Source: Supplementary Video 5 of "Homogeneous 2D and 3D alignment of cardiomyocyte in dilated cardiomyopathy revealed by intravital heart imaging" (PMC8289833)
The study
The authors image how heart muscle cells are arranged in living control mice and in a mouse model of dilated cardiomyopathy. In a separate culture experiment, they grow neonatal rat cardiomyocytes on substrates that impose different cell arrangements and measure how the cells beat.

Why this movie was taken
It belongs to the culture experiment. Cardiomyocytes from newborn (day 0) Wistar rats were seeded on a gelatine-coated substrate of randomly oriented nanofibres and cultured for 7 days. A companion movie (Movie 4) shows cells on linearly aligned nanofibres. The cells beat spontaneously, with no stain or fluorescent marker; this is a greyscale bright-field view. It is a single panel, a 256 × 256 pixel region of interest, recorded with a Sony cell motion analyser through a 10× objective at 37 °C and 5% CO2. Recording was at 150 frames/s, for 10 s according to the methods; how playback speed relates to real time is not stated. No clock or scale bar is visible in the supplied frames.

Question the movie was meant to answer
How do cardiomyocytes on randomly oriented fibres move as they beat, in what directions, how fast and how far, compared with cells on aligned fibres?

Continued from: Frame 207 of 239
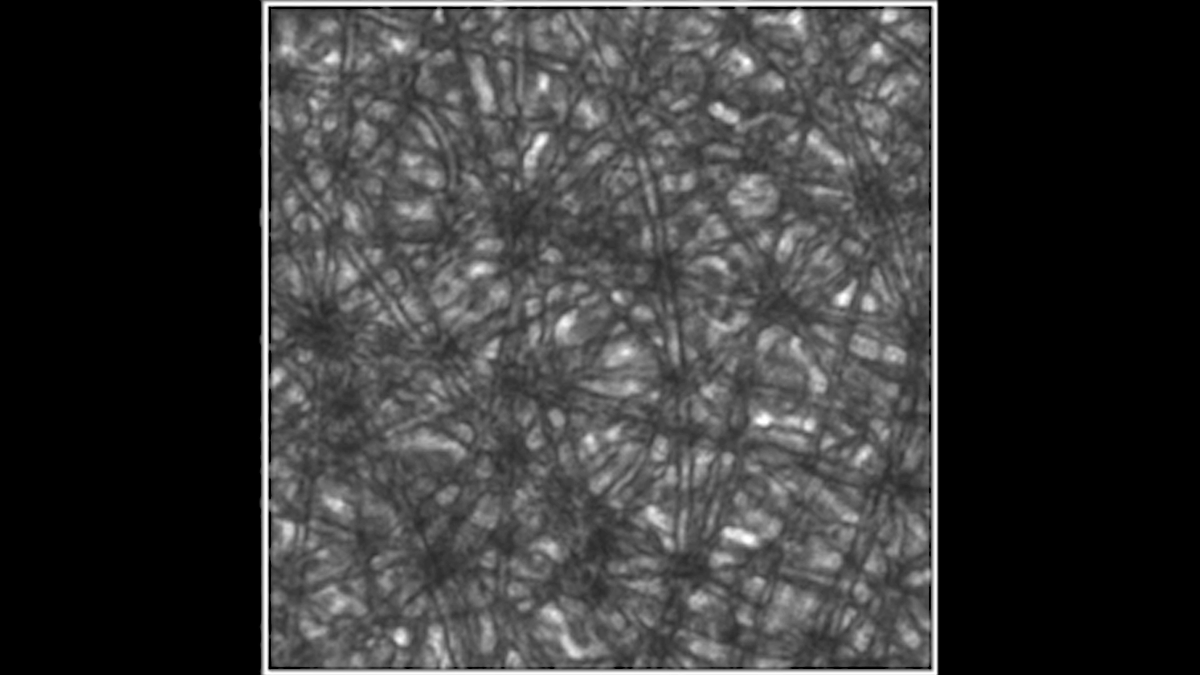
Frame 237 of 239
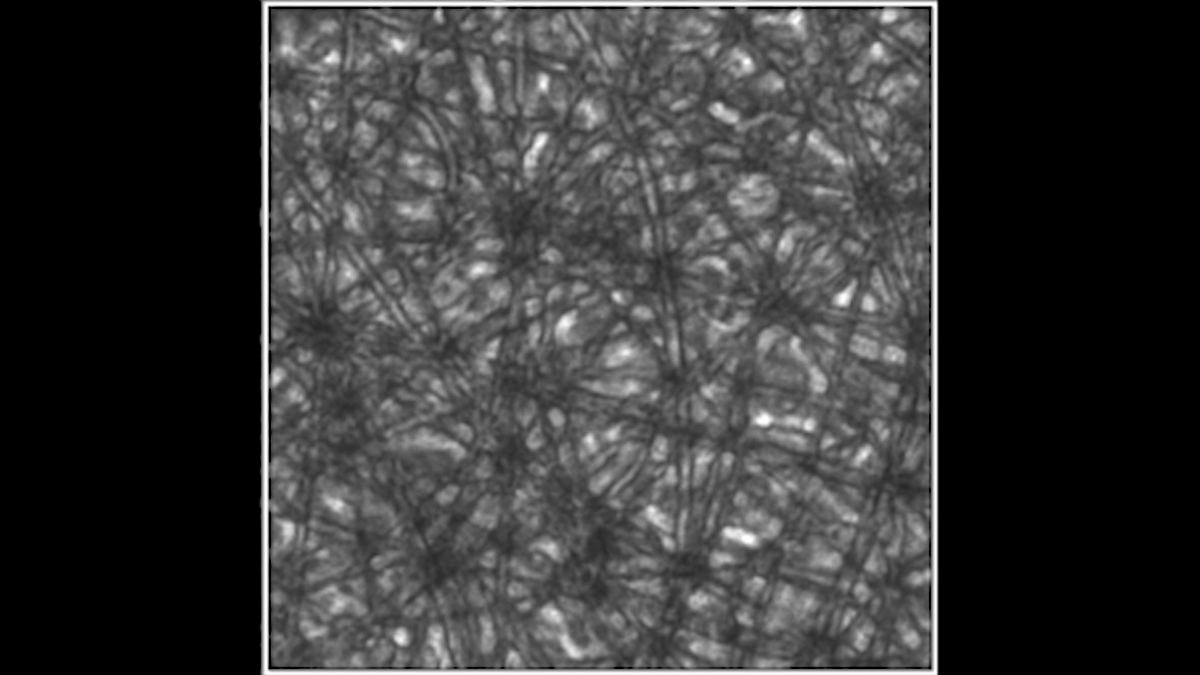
The cells finish relaxing by about frame 212 and then rest in diastole to frame 237. Around the upper left node, the streaks in the large oval body rejoin around its dark spot, and the band, curved strand and rounded body stay in their earlier resting shapes; the lower right settles and stays equally still. This third return to the same shape, again about 16 frames after onset, supports an elastic twitch with no clear residual shortening.

Calcium is probably low again. Only about 40 frames have passed since onset, against 78 and 102 between beats, so the silence is expected. In other neonatal rat cultures twitches often last a few hundred milliseconds, between the 0.05 s and 0.7 s of my two timings, so true speed remains open.

Across three beats the cells reshaped locally while nodes and strands stayed anchored, and their movements pointed in all directions with no common axis. Opposed pulls on the random mat could explain this, but only comparison with aligned cells can test it.

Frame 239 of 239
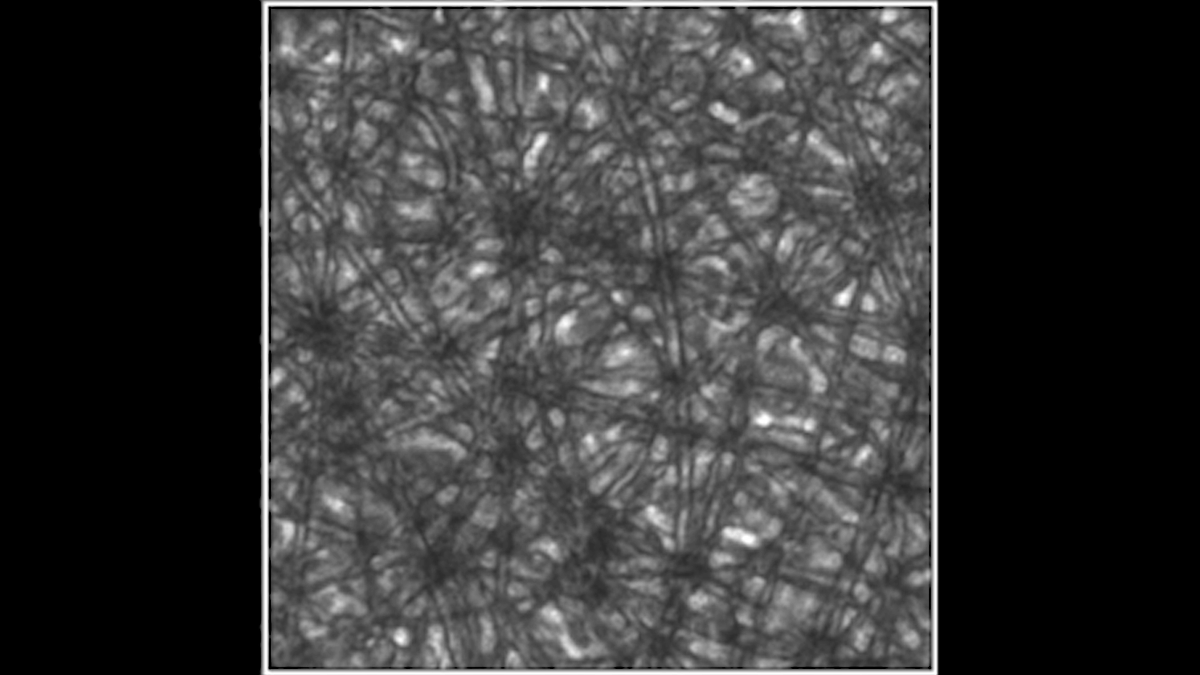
The sheet stays in diastole to the end of the movie, with no new beat and no visible change. The cells around the upper left node keep their resting shape, and the streaked bodies and strands between the dark nodes in the lower right match the previous frame to within flicker.

This is expected about 42 frames after the last onset, since the earlier beats came 78 and 102 frames apart. Calcium is probably low and cross-bridges mostly detached, while the pacing cells have not yet reached threshold.

The movie therefore ends with three similar, brief twitches separated by long, uneven rests, each involving nearly the whole sheet at once. Local reshaping with little net travel fits opposed pulls on a random mat, but stiff attachment could look the same, and the uncertain timing leaves absolute speed unresolved.

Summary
Neonatal cardiomyocytes on this random mat contract when an action potential releases calcium and cross-bridges shorten the myofibrils. They relax as calcium is cleared and stretched attachments probably restore their shape. Calcium and voltage were not imaged, so those steps come from other work. Nearly the whole sheet beat together three times, first moving at frames 17, 95 and 197, and deforming most in the upper left and lower right. Each contraction peaked within 2–4 frames, began to release about 6 frames after first movement, stayed above half its peak for about 8 frames and had settled by about frames 31, 110 and 212. The three peaks agree within about 1%, and each rest returns to the shape of frame 1 within about 4% of the twitch movement, supporting elastic recovery. Every picture is shown for two frames. If all camera frames were kept, a twitch lasts about 0.05 s and onsets are 0.26 and 0.34 s apart; if the movie spans 10 s, these become about 0.7, 3.3 and 4.3 s. The slower reading seems more likely, since a 0.05 s twitch would be unusually brief, and isolated neonatal rat cells elsewhere beat mostly near 0.3 Hz [PMC5335656].

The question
Direction: movements at the peak of the beat (frames 21, 99 and 201) point all ways, with almost no preferred axis (order 0.08, where 1 means one shared axis). In the companion movie of aligned cells the same measure gives 0.65, along the fibres. Distance: the average shift at peak is about 0.1% of the field's width on random fibres and about 0.35% on aligned ones, roughly three times farther; without a scale bar I can't give micrometres. Speed: the fastest picture-to-picture movement is about twice as large on aligned fibres in both contraction and relaxation, if both movies play at the same rate. In both, contraction is faster than relaxation. Aligned cells also hold longer, staying above half-peak for about 12 frames rather than 8. This is one field of each, so it illustrates the difference and does not establish it. Uncertain timing prevents absolute speeds.

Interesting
First, rest varied (onsets 78 then 102 frames apart) while the twitch stayed the same. Pacing cells may depolarise irregularly while calcium handling and myofilaments set a steadier twitch. Confidence is moderate, with only two intervals; longer recordings with a voltage dye, and pacing at fixed rates, would test it.

Second, the sheet contracts almost as one but lets go unevenly. The upper left corner leads the lower left by less than one picture in each beat, whereas the lower right relaxes up to 1.4 frames before the upper edge, in the same order all three times. Fast spread through gap junctions could give the shared start, and local differences in calcium clearance or load the uneven release. Confidence in the repeated order is moderate, in the cause low; fast calcium imaging with and without a gap-junction blocker would separate them.

Third, the dark nodes I followed move only about a tenth as far as the most mobile bodies, or less, while bodies between them deform and recover. They may be adhesion sites where opposed forces balance, so that shortening in one cell is spent on stretching its neighbours and little becomes travel. Confidence in the anchoring is good, in the cause low; vinculin and α-actinin staining, traction measurements and softer fibres would test it.

